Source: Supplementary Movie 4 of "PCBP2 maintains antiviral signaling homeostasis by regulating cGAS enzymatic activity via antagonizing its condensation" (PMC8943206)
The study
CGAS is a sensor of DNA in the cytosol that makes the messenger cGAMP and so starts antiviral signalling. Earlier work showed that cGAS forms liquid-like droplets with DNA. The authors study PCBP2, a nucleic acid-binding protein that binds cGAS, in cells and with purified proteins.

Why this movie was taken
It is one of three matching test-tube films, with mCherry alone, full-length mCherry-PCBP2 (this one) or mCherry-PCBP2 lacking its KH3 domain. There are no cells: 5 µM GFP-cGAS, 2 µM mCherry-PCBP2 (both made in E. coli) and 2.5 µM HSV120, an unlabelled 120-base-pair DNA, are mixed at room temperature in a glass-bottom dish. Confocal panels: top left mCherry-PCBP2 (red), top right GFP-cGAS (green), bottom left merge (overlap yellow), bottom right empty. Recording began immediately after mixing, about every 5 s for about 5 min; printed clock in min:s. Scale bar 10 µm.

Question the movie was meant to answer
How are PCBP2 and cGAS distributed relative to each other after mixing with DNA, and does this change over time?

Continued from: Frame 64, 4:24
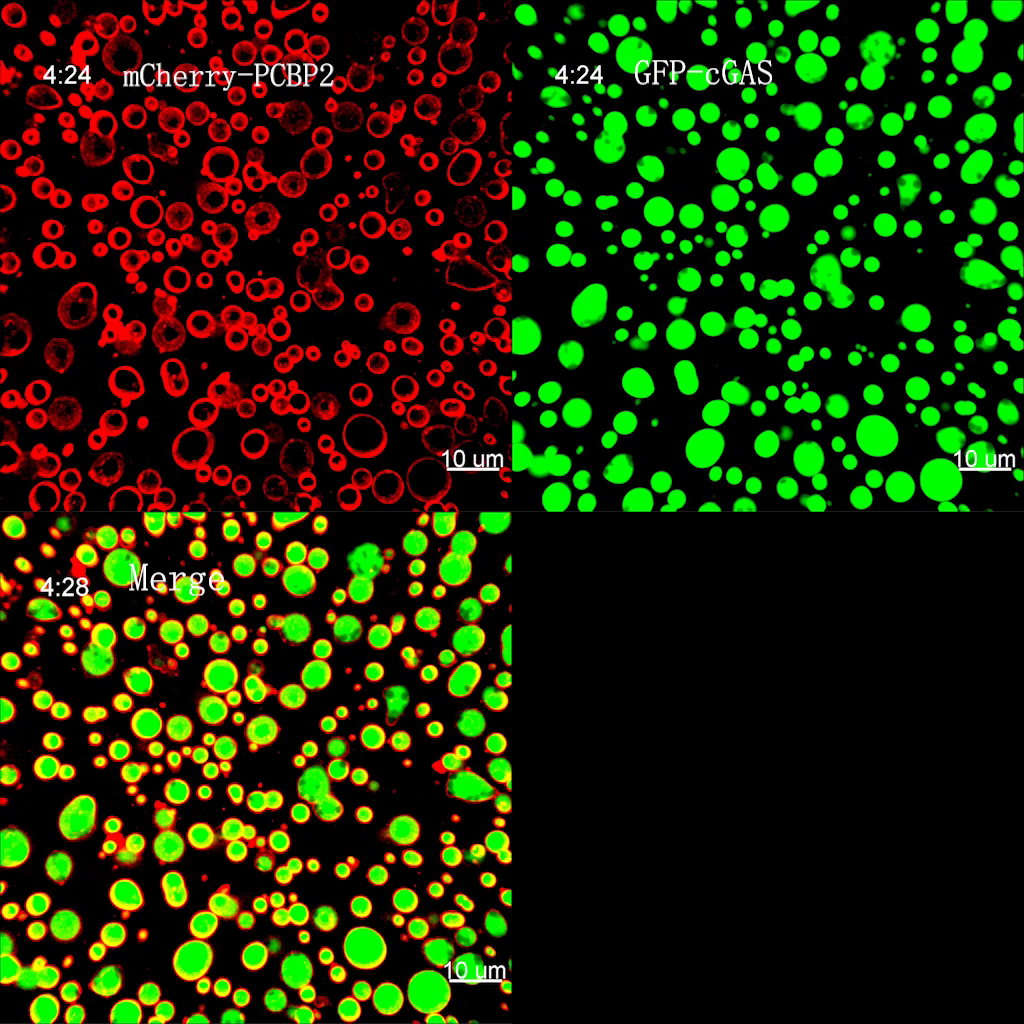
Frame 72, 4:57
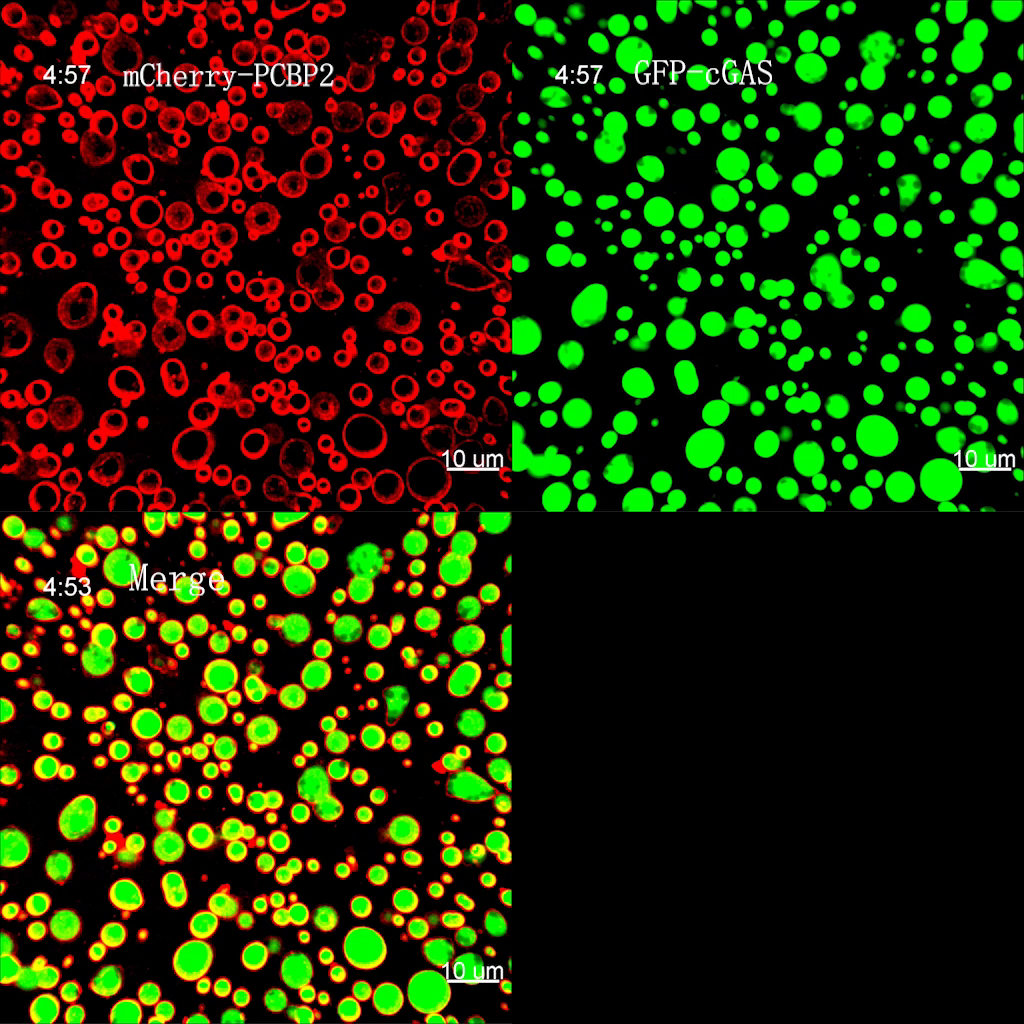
The cGAS-DNA droplets end the recording much as they have been for the last minute, with PCBP2 at their surfaces and larger cores still PCBP2-poor at 4:57. Many of the smallest droplets now look hazy with PCBP2 throughout, which could be entry or simply thick coats blurring together across a small body. PCBP2 and cGAS therefore share a droplet but remain largely spatially separated inside it, a layered arrangement that was present from the first frame; it strengthened, with outlines about 1.7 times their starting brightness, rather than evolving into mixing. Five minutes cannot show whether this is equilibrium or a slow, kinetically trapped state.

Solution still delivers a few droplets. The faint cGAS bodies seen in two gaps at 4:24 sharpen within seconds into ringed droplets, supporting the idea that they were sinking into focus already coated. Another cGAS body appears near the edge of the field with little PCBP2, so coating either varies or is missed while a droplet is out of focus.

Necked bodies, cGAS-poor pockets and the PCBP2 loop persist, though some cGAS signal has returned toward the loop. This film alone cannot show whether PCBP2 slows fusion or needs KH3 to form the coat; the companion films address that.

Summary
CGAS and DNA condense through multivalent contacts into liquid-like droplets [PMC9417938], and PCBP2 collects mainly at their surface. Compact cGAS bodies, many with PCBP2 rings, already exist at 0:00, so assembly began during mixing. Droplets then accumulate quickly until about 1:53 and more slowly to 4:57. Many arrive already ringed, so they probably formed in solution and settled. Some merge and relax: one pair necked at 0:38 is a smooth oval by 2:31, with PCBP2 around the outside, and another flows slowly from 1:24 to the end. Others barely relax, probably because of viscous interiors, adhesion to glass or the coat.

PCBP2 at settled edges brightens in every interval, by about 12% per 38 s until 1:53 and 3% near the end, about 1.7-fold overall, while cGAS outlines hardly change. PCBP2 therefore may keep joining existing surfaces. However, the mCherry-alone film shows a similar rise in solution signal without any coat, so detection drift could explain part of it. Unequal gains among droplets argue that it is not the whole cause.

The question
PCBP2 and cGAS occupy the same droplets but different zones: cGAS fills the body and PCBP2 forms a shell. The shell is present at 0:00 and persists to 4:57. It changes mainly by strengthening, while larger cores remain PCBP2-poor. Many small droplets become hazy with PCBP2, which could be limited entry or blur from a thick coat.

In the companion films, neither mCherry nor PCBP2 lacking KH3 forms rings; both stay mostly in solution and are depleted from the droplets. The shell is therefore a property of PCBP2 rather than its tag, and probably needs KH3.

The movie answers the distribution question clearly, and change over time partly. cGAS is saturated, the first seconds are missing, and display or focus could affect ring brightness. It cannot show why layering occurs, whether it is at equilibrium, or whether it alters cGAS activity.

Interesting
1. Many small droplets have strong rings, while several large ones start faint and strengthen by 4:57. PCBP2 may load gradually, perhaps limited by supply or by surface area gained during fusion. The pattern is fairly clear, its cause uncertain. Adding PCBP2 to preformed droplets and measuring shell intensity against radius, in unsaturated z-stacks with a fixed reference dye, would test this.

2. PCBP2 traces an angular outline around one large droplet. In another, cGAS withdraws from a tapered tail between about 1:15 and 1:53 while PCBP2 stays behind as a loop. PCBP2 may form a cohesive film that resists rounding. Droplets here are also much smaller than in both companion films (area-weighted mean diameter about 6 against 16–19 µm), consistent with a coat that limits coalescence, as MEG-3 clusters do on PGL-3 droplets [PMC8758715]. I have moderate confidence at most: these are single films, and glass contact or weaker condensation could contribute. Photobleaching recovery of the shell, micropipette deformation and passivated glass would help.

3. Some droplets keep cGAS-poor pockets to the end, mostly without obvious PCBP2 rims. If PCBP2 favoured every cGAS-DNA interface, pocket walls should be coated, so access from outside may matter. Confidence is low because pockets may lie out of plane. Labelled DNA, three-dimensional imaging and varying the order of addition could test it.

